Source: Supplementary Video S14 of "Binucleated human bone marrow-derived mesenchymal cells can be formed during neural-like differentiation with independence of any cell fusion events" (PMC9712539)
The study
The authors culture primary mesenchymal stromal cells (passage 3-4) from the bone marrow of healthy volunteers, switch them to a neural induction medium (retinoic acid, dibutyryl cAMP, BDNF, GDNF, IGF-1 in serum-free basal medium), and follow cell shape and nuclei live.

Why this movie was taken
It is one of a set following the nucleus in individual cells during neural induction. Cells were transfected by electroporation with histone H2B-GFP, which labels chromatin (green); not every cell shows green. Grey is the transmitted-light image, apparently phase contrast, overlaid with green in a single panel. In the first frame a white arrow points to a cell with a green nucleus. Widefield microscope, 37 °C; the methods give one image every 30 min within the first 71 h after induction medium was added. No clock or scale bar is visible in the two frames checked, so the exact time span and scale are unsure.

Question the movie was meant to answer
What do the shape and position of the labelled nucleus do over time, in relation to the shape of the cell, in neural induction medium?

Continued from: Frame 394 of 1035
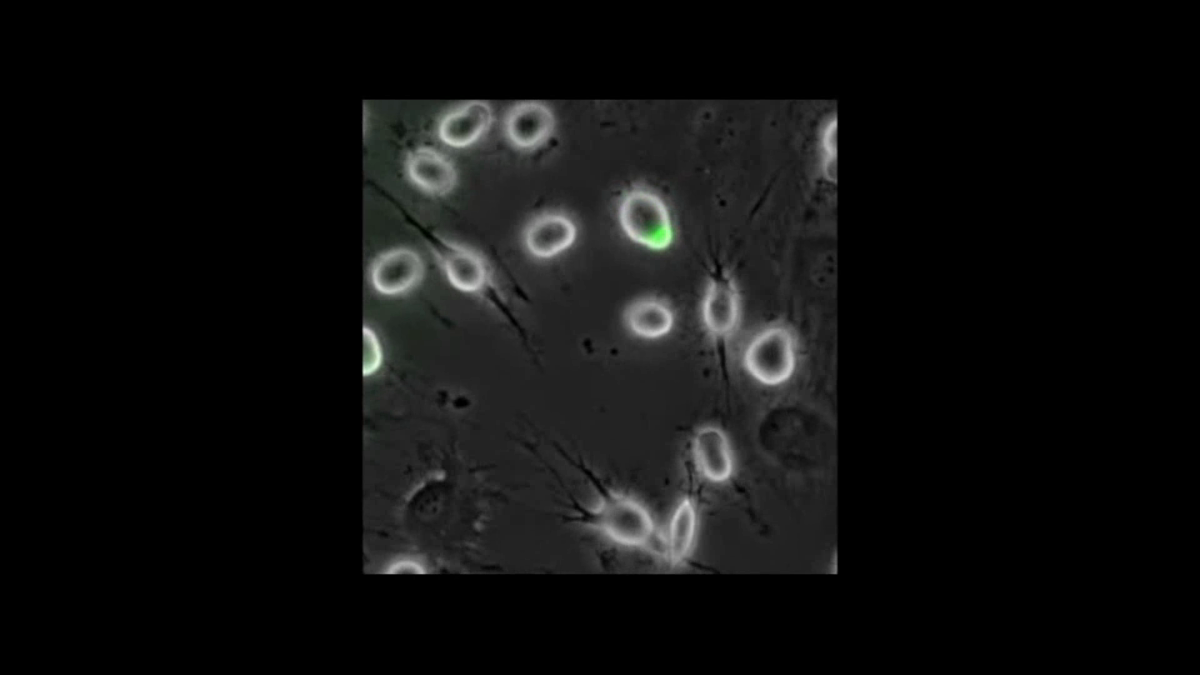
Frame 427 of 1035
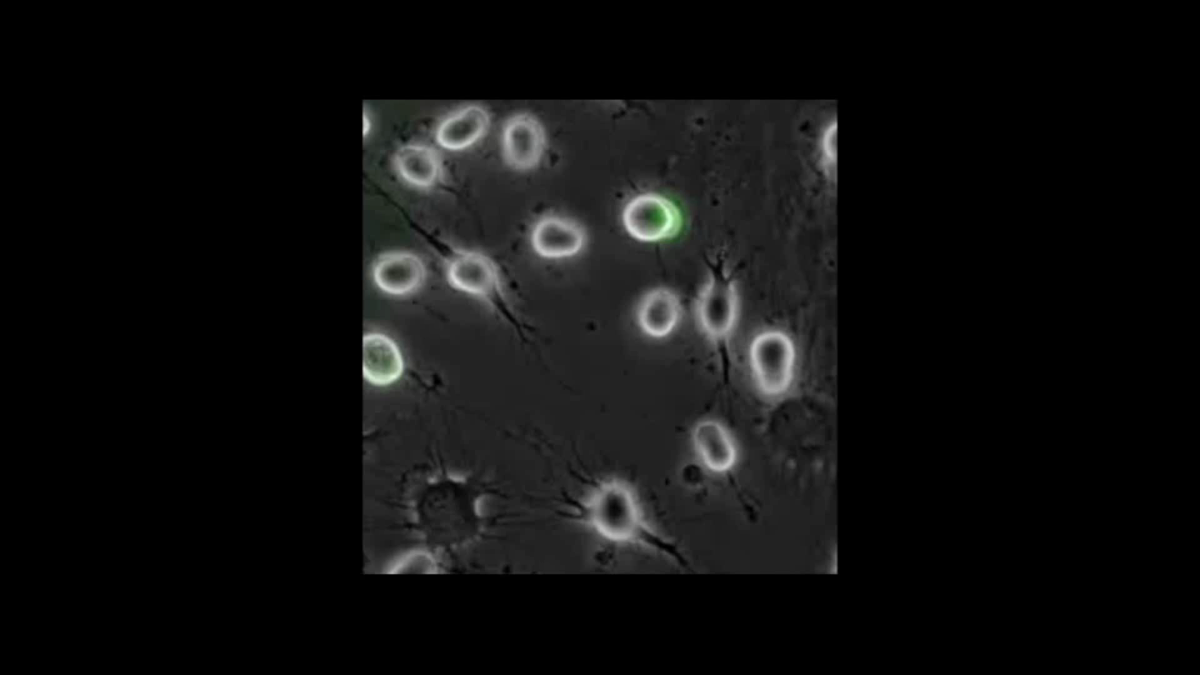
The labelled cell now carries its nucleus around the periphery inside a persistent lobe. The H2B-GFP mass swings from the lower pole to the adjacent side, and the lobe goes with it, first as a necked bud and then as a broader cap with a nearly flat inner face, while the rest of the body stays round. This coupling fits rocking of a weakly anchored cell or a travelling cortical constriction; a round body gives no landmark to separate them. Finally the signal blurs beyond two overlapping edges, so the nuclear lobe has probably tilted out of focus. No process regrows.

The small spindle beside the multipolar cell balls up out of focus and then disappears from that spot, most likely through detachment, so its spindle shape was not stable. The multipolar cell keeps a thick process there, while its opposite processes shorten. The flat cell contracts again into a compact star with radial arms, so my suggested respreading was at most brief. An unlabelled round cell also forms a lobe before becoming pear-shaped.

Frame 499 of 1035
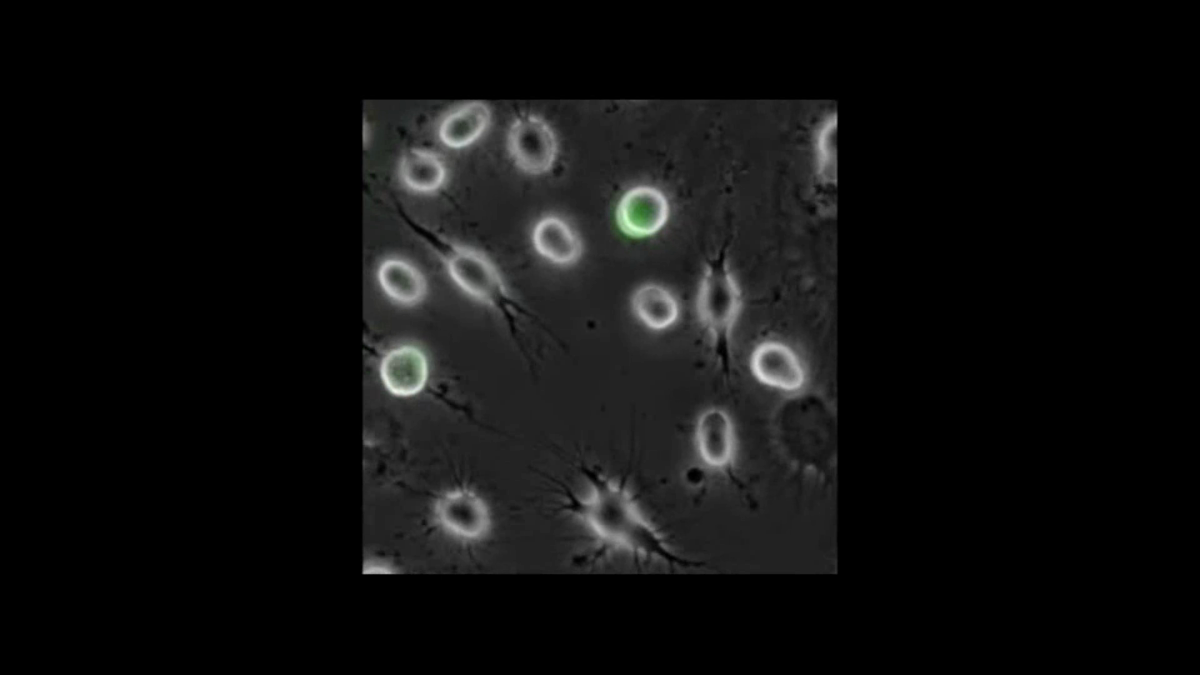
The labelled cell stays round and process-free while its nucleus keeps shifting between sides of the body, mostly out of focus. The broad, dim H2B-GFP signal moves from the cell's side to one lower flank, fills the body for about three images, then leans to one lower flank and back to the other, where it still spans two overlapping edges at the end. The necked lobe has disappeared, so nuclear displacement does not depend on it. A nucleus held above or below the focal plane fits this long blur, through rocking of a weakly anchored cell or nuclear movement inside it; the true shape cannot be read here.

Neighbours show that contraction need not end process growth. The bipolar cell's lower process shortens, then reappears longer and forked as the body elongates into a spindle. The multipolar cell broadens and sends spikes from several sides, reversing its earlier shortening. An upper round cell also gains fine spikes, probably renewing adhesion. Conversely, the flat star-shaped cell rounds fully, keeping only fine radial strands, while the faintly fluorescent cell at the edge of the field shifts its body toward its inner process.

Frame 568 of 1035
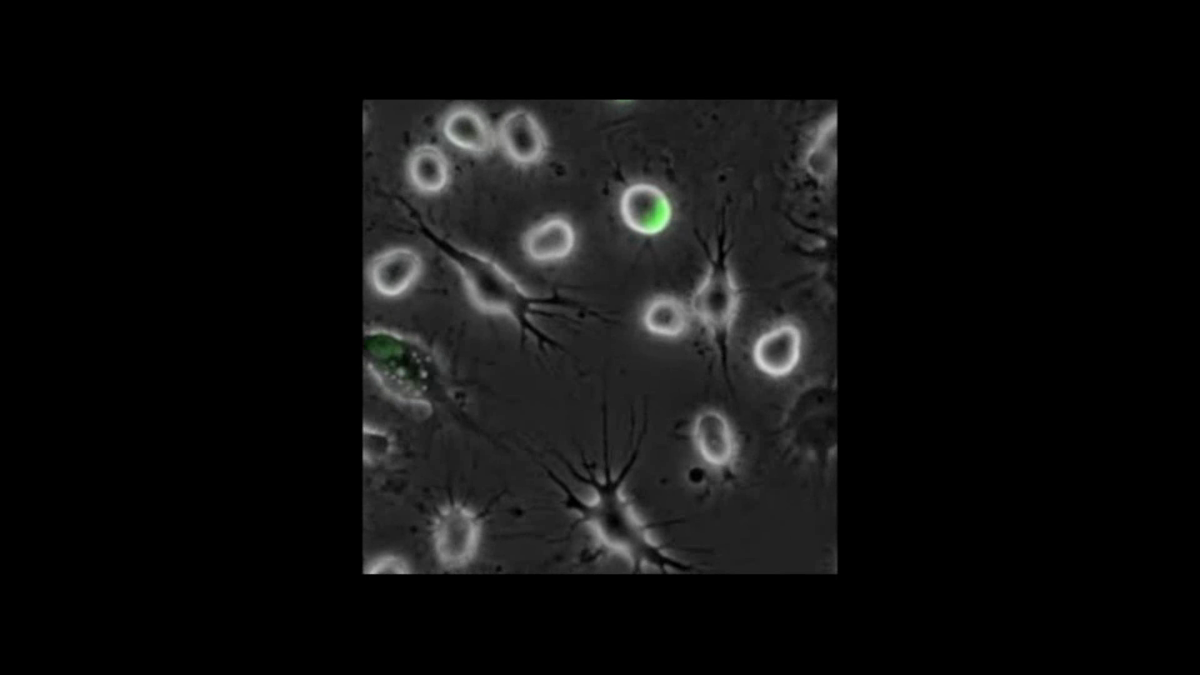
The labelled cell stays round while its nucleus drifts slowly around the periphery. The H2B-GFP mass sharpens into a compact cap, passing from one lower flank through the bottom pole to the opposite flank, always against the cortex and in small steps, unlike its earlier jumps between sides. This continuous path fits rocking of a weakly anchored cell or nuclear sliding. Fine strands are visible around the cell at the end, possibly new adhesions, but no process has formed.

The fluorescent cell at the edge of the field now shows the reverse of rounding. Its diffuse signal gathers at one side, short spikes ring the body, and then the cell flattens abruptly. A well-defined oval nucleus lies at the end away from the process, with granules, perhaps vesicles, beside it. Nuclear shape therefore appears to follow cell spreading; renewed adhesion and actin tension probably flatten both.

The bipolar cell also loses its thick halo and broadens while its lower process fans out. The multipolar cell lengthens several upward branches, and the spindle cell rebranches its upper process, so outgrowth proceeds in anchored neighbours.

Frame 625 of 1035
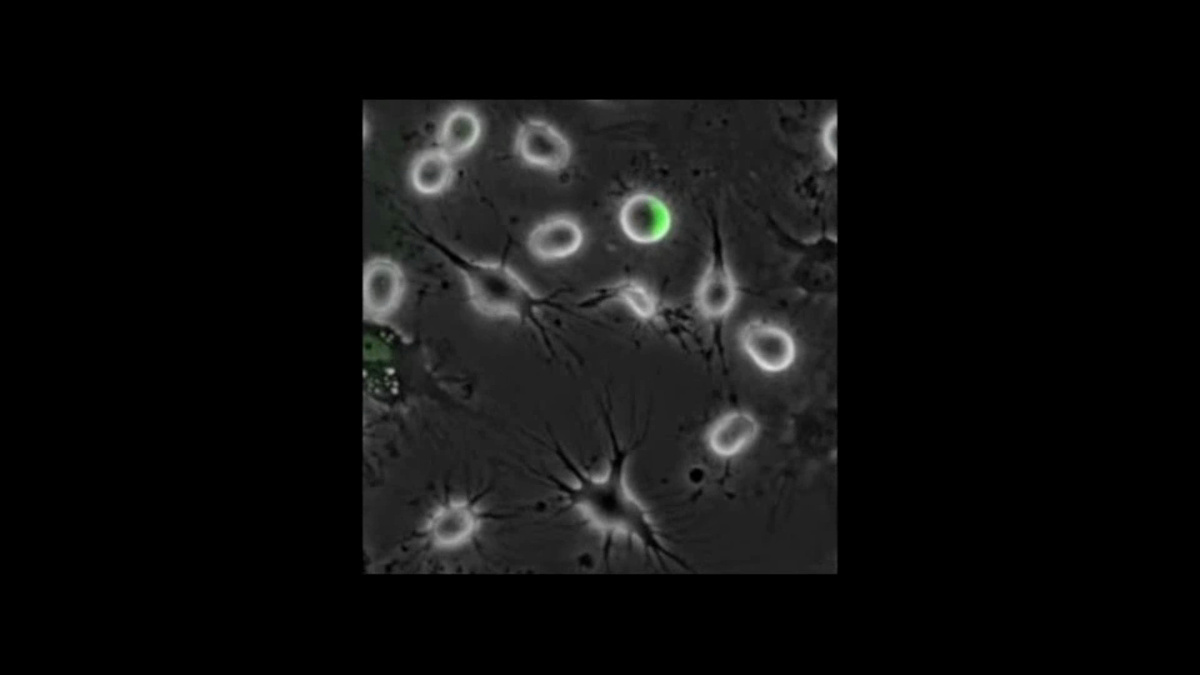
The labelled cell stays round, but its nucleus now stays on the same flank. The H2B-GFP cap shifts only slightly, from the lower flank to the side, and ends as a half-moon with a nearly straight inner face. Less swinging, with short fine spikes around the margin, suggests firmer anchorage, which would favour whole-cell rocking as a cause of the earlier journeys; this remains a guess.

The small unlabelled round cell between the labelled cell and the spindle leaves the round state. It first shrinks, becomes ringed with short spikes, then within one image collapses to a small bent body with broken-looking branches on opposite sides, and afterwards scarcely changes. No long processes were left there to retract from, so new outgrowth is possible, but the sudden collapse, fragmented branches and loss of movement fit a failing cell at least as well.

The spindle contracts to a teardrop while keeping both processes, and the bipolar cell's body shortens as its fan is remodelled. The flat fluorescent cell keeps an oval nucleus with a dark spot, probably a nucleolus, consistent with interphase.

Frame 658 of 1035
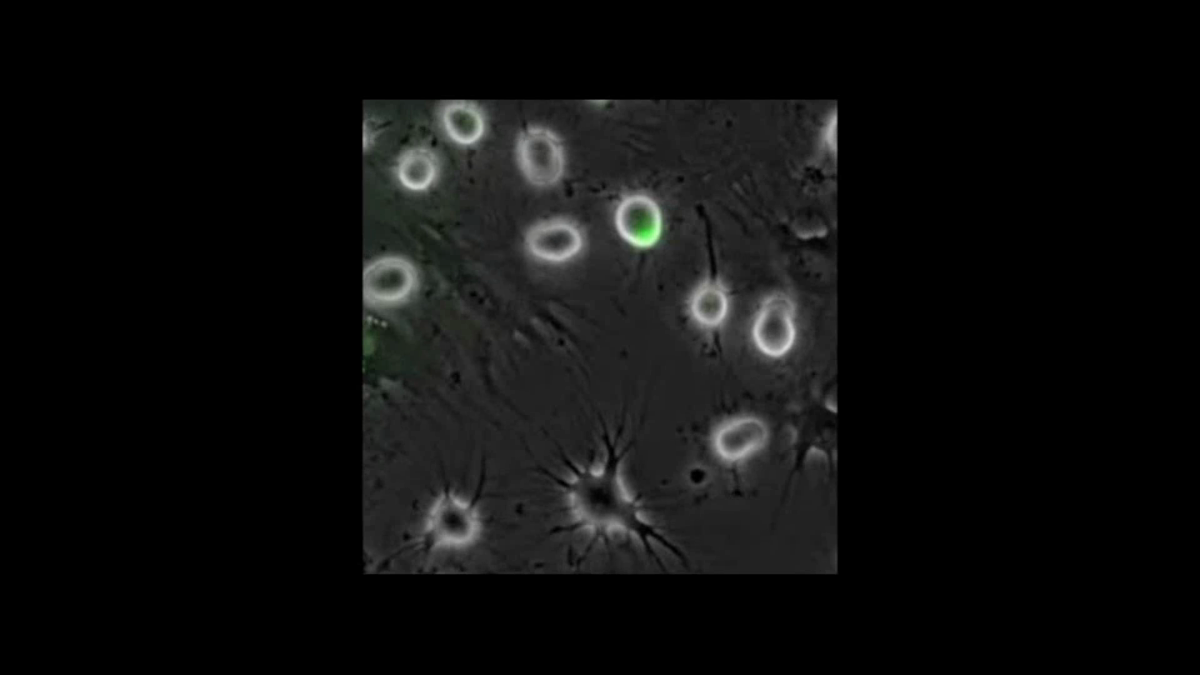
The labelled cell's nucleus resumes its travel while the body stays round and unbranched, so the apparent settling was only temporary. H2B-GFP chromatin slides along the cortex from the flank to the lower pole as the body becomes oval, remaining a single mass. Fine strands appear beneath that pole, but nothing has grown into a process.

The spindle cell shows retraction and regrowth together: its body rounds, its lower process shrinks to a stub, and its upper process shortens, then reappears as a long, thin shaft with a small terminal swelling, perhaps growth cone-like. A faint central signal appears there too, but is too weak to identify as chromatin.

The bipolar cell loses its halo and processes and flattens into a broad, streaked sheet, suggesting restored adhesion and actin cables. The small branched cell holds still, then blurs and vanishes, probably by detaching, which favours a failing cell over secure outgrowth.

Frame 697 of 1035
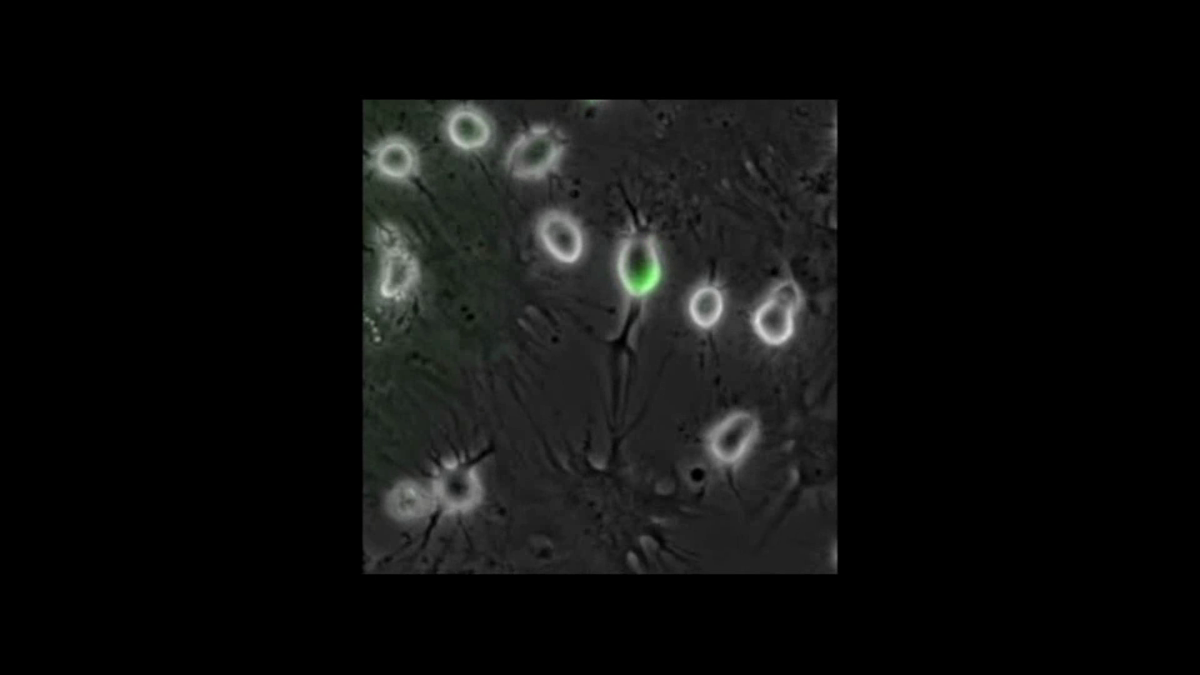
The labelled cell leaves its long round, process-free state and becomes bipolar, with its nucleus now on the side of the stronger process. A short strand at the lower pole forks, then lengthens into a thick, branched shaft reaching the multipolar neighbour's margin; contact is unproven. A shorter branched process follows at the upper pole. The body narrows and shifts toward the lower shaft, probably pulled by newly adherent branches. H2B-GFP chromatin remains one mass in the lower half, ending against the lower flank. In the earlier polarisation the nucleus lay opposite the main process, so nuclear position does not predict outgrowth in a fixed way. Its travel is small, as it already was in the late round state, so the slowing came before these branches; firmer adhesion could underlie both.

The multipolar cell loses its halo and flattens into a thin sheet as its arms merge into the margin, probably restoring adhesion and tension. The spindle cell's upper shaft instead thins to a stub, so that regrowth was transient. A round cell near the edge of the field abruptly becomes ragged and granular; early spreading and damage both remain possible.

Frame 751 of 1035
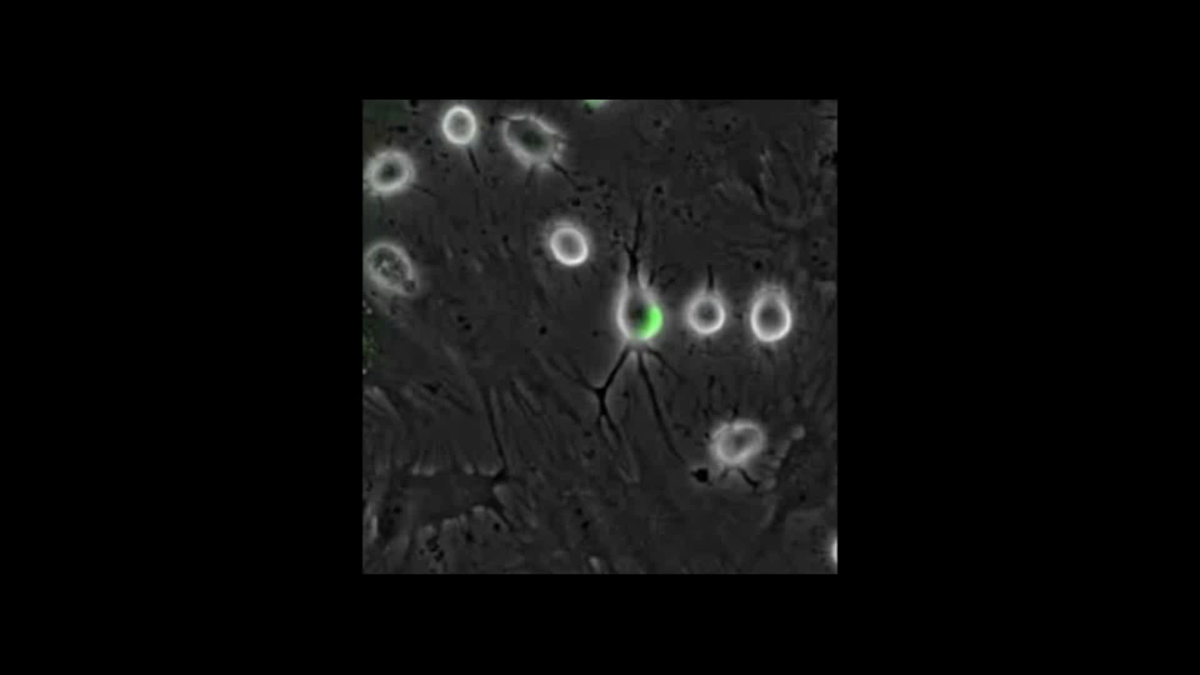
The labelled cell is turning from bipolar to multipolar, and its body is moving toward its lower branches. The thick lower shaft first narrows and forks at a distance. The fork then moves up toward the body, and finally the body advances to it, leaving separate processes rooted at its base. Probably, adherent branches straighten under tension and split the shared shaft, then help haul the body forward. The upper process also lengthens from a tapered base.

The H2B-GFP chromatin moves with the body as one flank-hugging mass, narrowing into a half-moon with a straighter inner face. It neither circles the cell nor enters the dividing branches. This fits firmer anchorage, but its travel was already small before the branches formed, so they need not be what holds it.

The multipolar neighbour and then the star-shaped cell flatten until barely visible, while a scalloped margin near the star's former site suggests later local withdrawal. The ragged cell becomes compact and granular, making stable spreading unlikely and damage or vacuolation more plausible. The pear-shaped cell absorbs its lobe without dividing.

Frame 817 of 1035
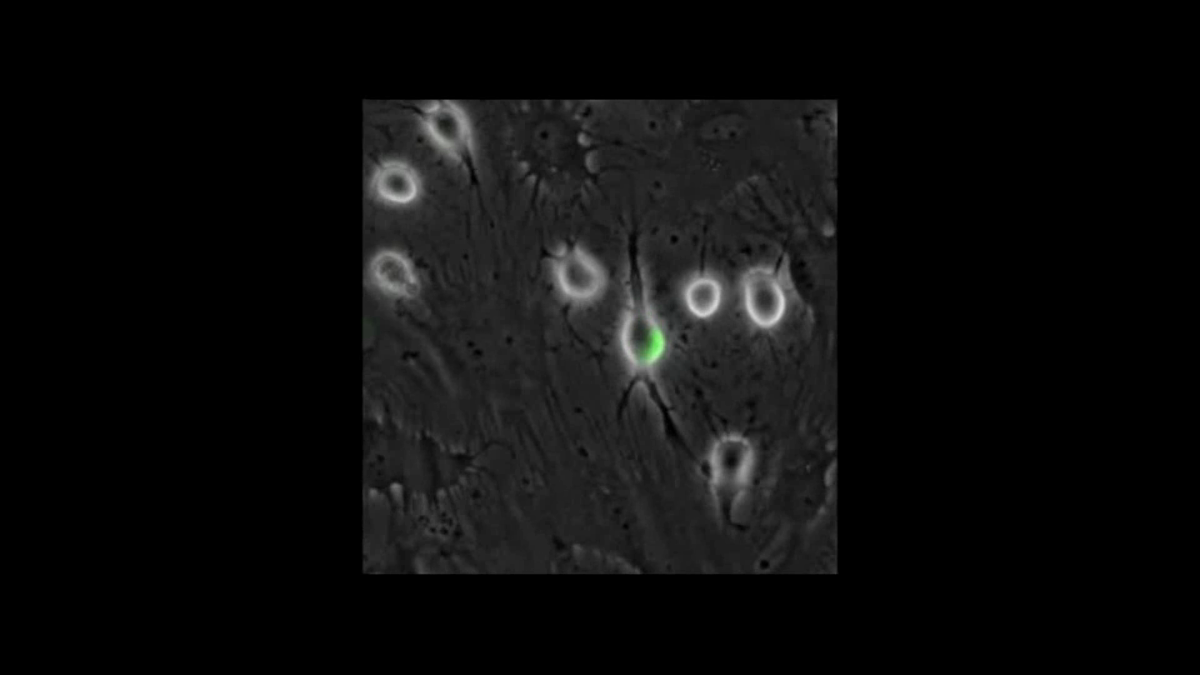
The labelled cell is now held between opposing processes and shifts along the line joining them, with its nucleus riding along. The body first slides toward the lower branches as the upper process straightens into a thick shaft, then moves partway back and down again, probably as anchored arms trade tension. The left lower branch fades and shortens while the right one thickens and carries a swelling that shifts back and forth along it. Its tip reaches a stationary dark particle beside the round neighbour, so contact with that cell is unproven. The lower arms also converge on a shared root again, so multipolarity is giving way to a bipolar shape.

H2B-GFP chromatin remains one half-moon, dipping toward the lower pole and returning to the same flank without entering a process. Limited travel therefore persists while the body itself moves, as expected if the nucleus is carried by an anchored cell.

Neighbours also leave rounding: a spiky cell above flattens abruptly into a scalloped sheet, the cell beside it becomes a teardrop with a stronger process, and the pear-shaped cell re-forms its lobe, then gains a long process there. The round cell below tapers into a branched process late.

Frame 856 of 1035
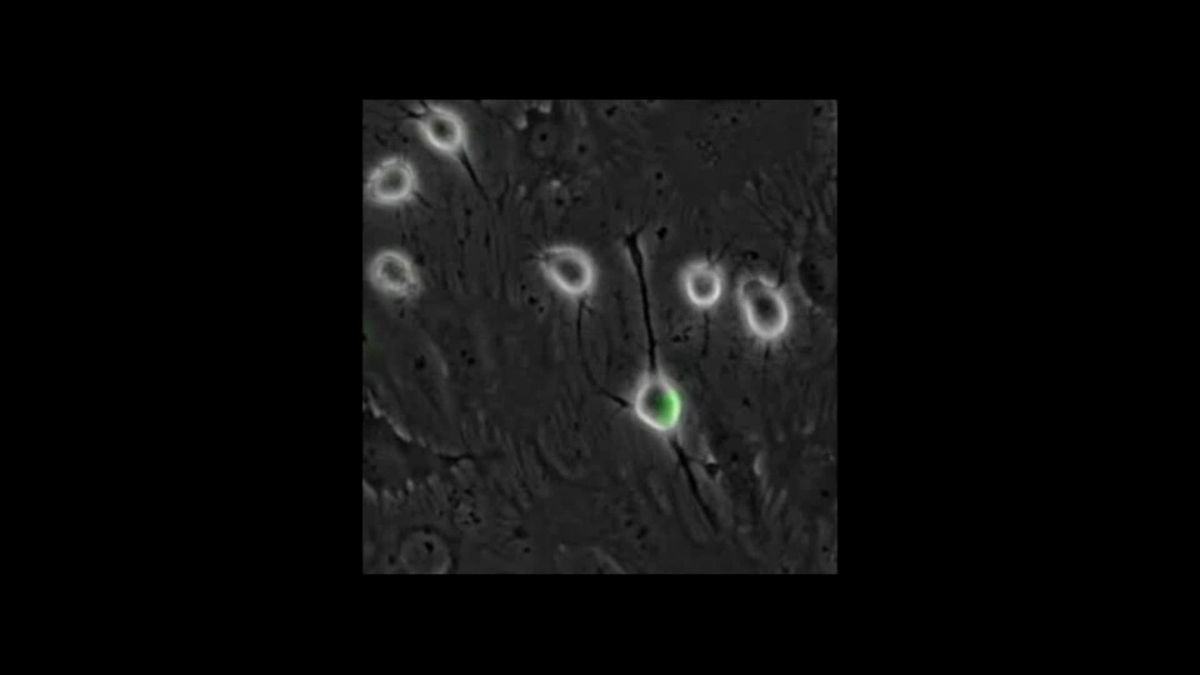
The labelled cell moves its body along its own processes, carrying the nucleus with it. After a slight move back, the body advances down the lower right shaft, mostly in one late step, and rounds. The upper process stretches into a thin shaft, but its tip stays nearly in place, so its added length comes mainly from body displacement, not outgrowth. Probably, the adherent lower arm pulls while the upper one pays out, resembling the somal translocation known from migrating neurons, although adherent fibroblastic cells could do this too.

H2B-GFP chromatin stays one mass on the same flank and broadens into a fuller half-moon, without leading into the shaft. The left branch lengthens, shrinks to a spur, then emerges from the body's side as the body advances.

The lower neighbour narrows to a branched spindle, then flattens almost out of view. The oval cell on the other side of the upper shaft from the pear-shaped one extends a curved process toward the labelled cell's left branch; contact is unproven.

